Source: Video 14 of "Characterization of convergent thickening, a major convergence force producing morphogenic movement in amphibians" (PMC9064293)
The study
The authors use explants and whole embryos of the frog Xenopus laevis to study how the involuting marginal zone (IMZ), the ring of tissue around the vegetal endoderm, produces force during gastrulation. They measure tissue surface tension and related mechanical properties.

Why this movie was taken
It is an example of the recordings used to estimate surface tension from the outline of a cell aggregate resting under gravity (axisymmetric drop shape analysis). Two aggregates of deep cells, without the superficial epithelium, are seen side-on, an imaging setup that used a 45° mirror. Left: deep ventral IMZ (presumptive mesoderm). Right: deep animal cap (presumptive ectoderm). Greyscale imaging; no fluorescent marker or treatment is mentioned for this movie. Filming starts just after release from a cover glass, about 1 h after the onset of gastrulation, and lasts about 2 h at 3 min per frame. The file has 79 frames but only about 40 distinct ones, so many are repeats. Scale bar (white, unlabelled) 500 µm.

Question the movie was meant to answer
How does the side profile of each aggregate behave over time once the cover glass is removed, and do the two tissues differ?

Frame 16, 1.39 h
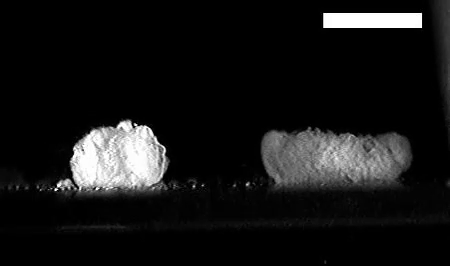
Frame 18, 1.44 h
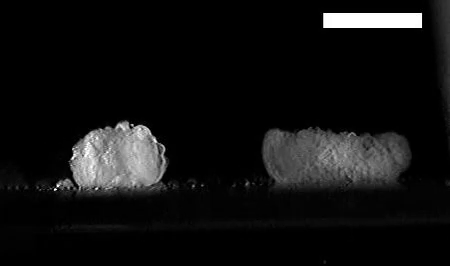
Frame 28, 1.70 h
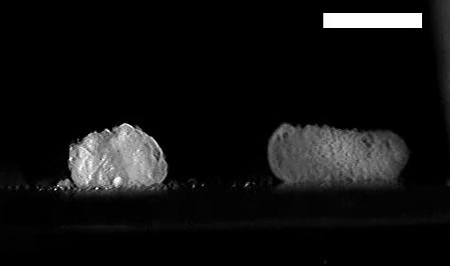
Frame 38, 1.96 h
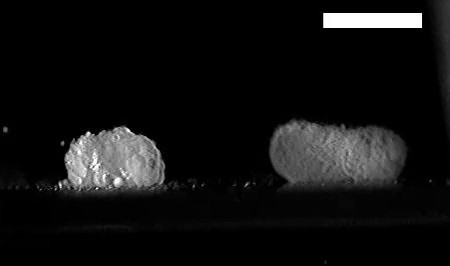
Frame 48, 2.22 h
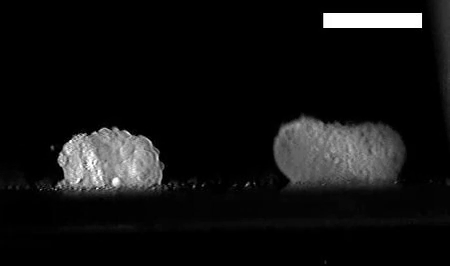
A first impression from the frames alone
Mesoderm rounds up, then partly flattens and widens again. Seen: the mesoderm narrows from about 660 to 490 µm by 1.39 h, then widens to about 530 µm by 2.48 h while its top falls from about 320 to 295 µm. The ectoderm keeps narrowing and rising over the same period. Known: a viscous drop with constant tension and density, released from a flatter state, should approach its final profile without reversing. Inference: the tension may fall with time, spreading on the floor may increase, or an elastic overshoot and slumping of an uneven mass may relax. For the tension measurement, the apparent tension of this tissue would depend on when the profile is read.

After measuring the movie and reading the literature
Frog mesoderm clump rounds up, then slumps sideways
One clump of frog mesoderm cells rounded up for about half an hour and then sagged and widened by about 6%, but it shifted and turned to one side while doing so, so the reversal is not good evidence that its surface tension fell.

This concerns one mesoderm aggregate (1 of 1), seen from one side. A second view and replicates do not exist in the material, so the cause stays untested.

After the cover glass is lifted, both clumps should pull in and rise under their own surface tension. The ectoderm does so throughout: its width goes from 867 to 638 µm. The ventral mesoderm rounds faster, to about 499 µm at 1.4-1.67 h, then widens to about 529 µm while its central height falls from 311 to 289 µm. The change is several times the frame-to-frame scatter, holds with two thresholds, and does not coincide with the brightness step or stage shift. The observation is confirmed; most of it happens between 1.67 and 2.2 h.

The way it happens matters. A drop losing tension should sag evenly to both sides. Here, at 13 of 13 heights, the left edge moves out by 49-67 µm while the right edge also moves left, by 9-51 µm; in the ectoderm both edges move inwards. Floor debris stays put. Nearly all reliable surface tracks go left (34 of 36, 71 of 71, 68 of 71) and down, faster high on the clump than low. The images show a high right shoulder that levels out leftwards. My reading, at about 60%, is that an uneven clump shifts, leans and turns after rounding. Local attachment to the floor, or uptake of loose cells on the left, may contribute.

Some results do not fit neatly. The surface keeps moving after the outline has levelled off, so that motion need not be what widened it. Height falls, which spin about a vertical axis cannot give. Young-Laplace fits give an apparent tension about twofold lower after 1.8 h, with small residuals. That agrees with the reader's point that, for this clump, apparent tension depends on when it is read. But the fit assumes axial symmetry, which fails here, so a true fall in tension is not shown. Of the reader's options, slumping of an uneven mass fits best.

The paper describes the movie as rounding up. Figure 5I plots mean ventral tension rising between G+1 and G+2 h, n = 4-6, without individual traces; a mean does not exclude an exception. The authors already prefer plate compression to this method. I found no mention of the reversal, but Methods lay beyond the readable text. None of three other side-view movies shows naked mesoderm. The finding is chiefly a caution about single-view tension measurements.

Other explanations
1. More adhesion to the floor on the left, or re-incorporation of loose cells there (0.2). For: contact width rises from 422 ± 6 to 495 ± 9 µm; left contact edge goes from x=75 back to 59 px. Against: part of the jump at frames 29-31 is the outline merging with the loose pile; the right contact edge does not spread and later retreats. It may act together with slumping.
2. Fall in tissue surface tension (0.12). For: Young-Laplace fits give density difference × g / tension of 21-32 per mm² at frames 21-27 and 47-77 from frame 33 on, an apparent tension about twofold lower, with fit residuals of only 6-9 µm. This measurement goes against my reading, and the residuals alone do not reveal the asymmetry. Against: the fit needs axial symmetry; the authors' mean for ventral IMZ rises from G+1 to G+2 h. A mean rise does not exclude a fall in one aggregate.
3. Elastic overshoot (0.05): the authors note solid-like behaviour at high strain; one-sided shift and continuing flow are not predicted.
4. Imaging artefact (0.03): checked and excluded as main cause.

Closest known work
Nearest opened: PMC9064293, the source. Same assay and movie; reports a mean rise in tension. Left as new: this example clump widens again after rounding, asymmetrically, over G+1.67 to 2.2 h.
PMC11285874 (opened at passages): adherent cell aggregates on patterned gels have internal flows; its drop model assumes axial symmetry and says real flow has asymmetric contributions. Different cells and an adhesive substrate.
PMC6994656 (opened at passages): Xenopus deep-ectoderm aggregates compact and re-epithelialise; no side profiles of mesoderm in the passages read.
Not opened, abstract only: PMC9468677 (aggregates flattened magnetically), PMC3563668 (contractility sets tension and viscosity), PMC5450835 (osmolarity and tissue tension in zebrafish). David et al. 2009/2014 and Luu et al. 2011, cited by the source for ADSA, were not found by my searches and not read; they may discuss asymmetric aggregates.

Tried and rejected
Threshold artefact from the brightness step: rejected, two thresholds agree. Stage shift at frames 57-59: real, about 1.5 px, but after the change. Pure spin about a vertical axis: insufficient, since height falls. Outline roughening as a sign of lost cohesion: no clear trend. Long surface tracks in a check had low correlations (down to 0.23); replaced by shorter forward-backward checked tracks in a check. Ectoderm drop fits had residuals of about 20 µm on a flat slab and were not used; a check ran out of time after frame 25. Absolute tension was not computed, as the density difference was not available to me.

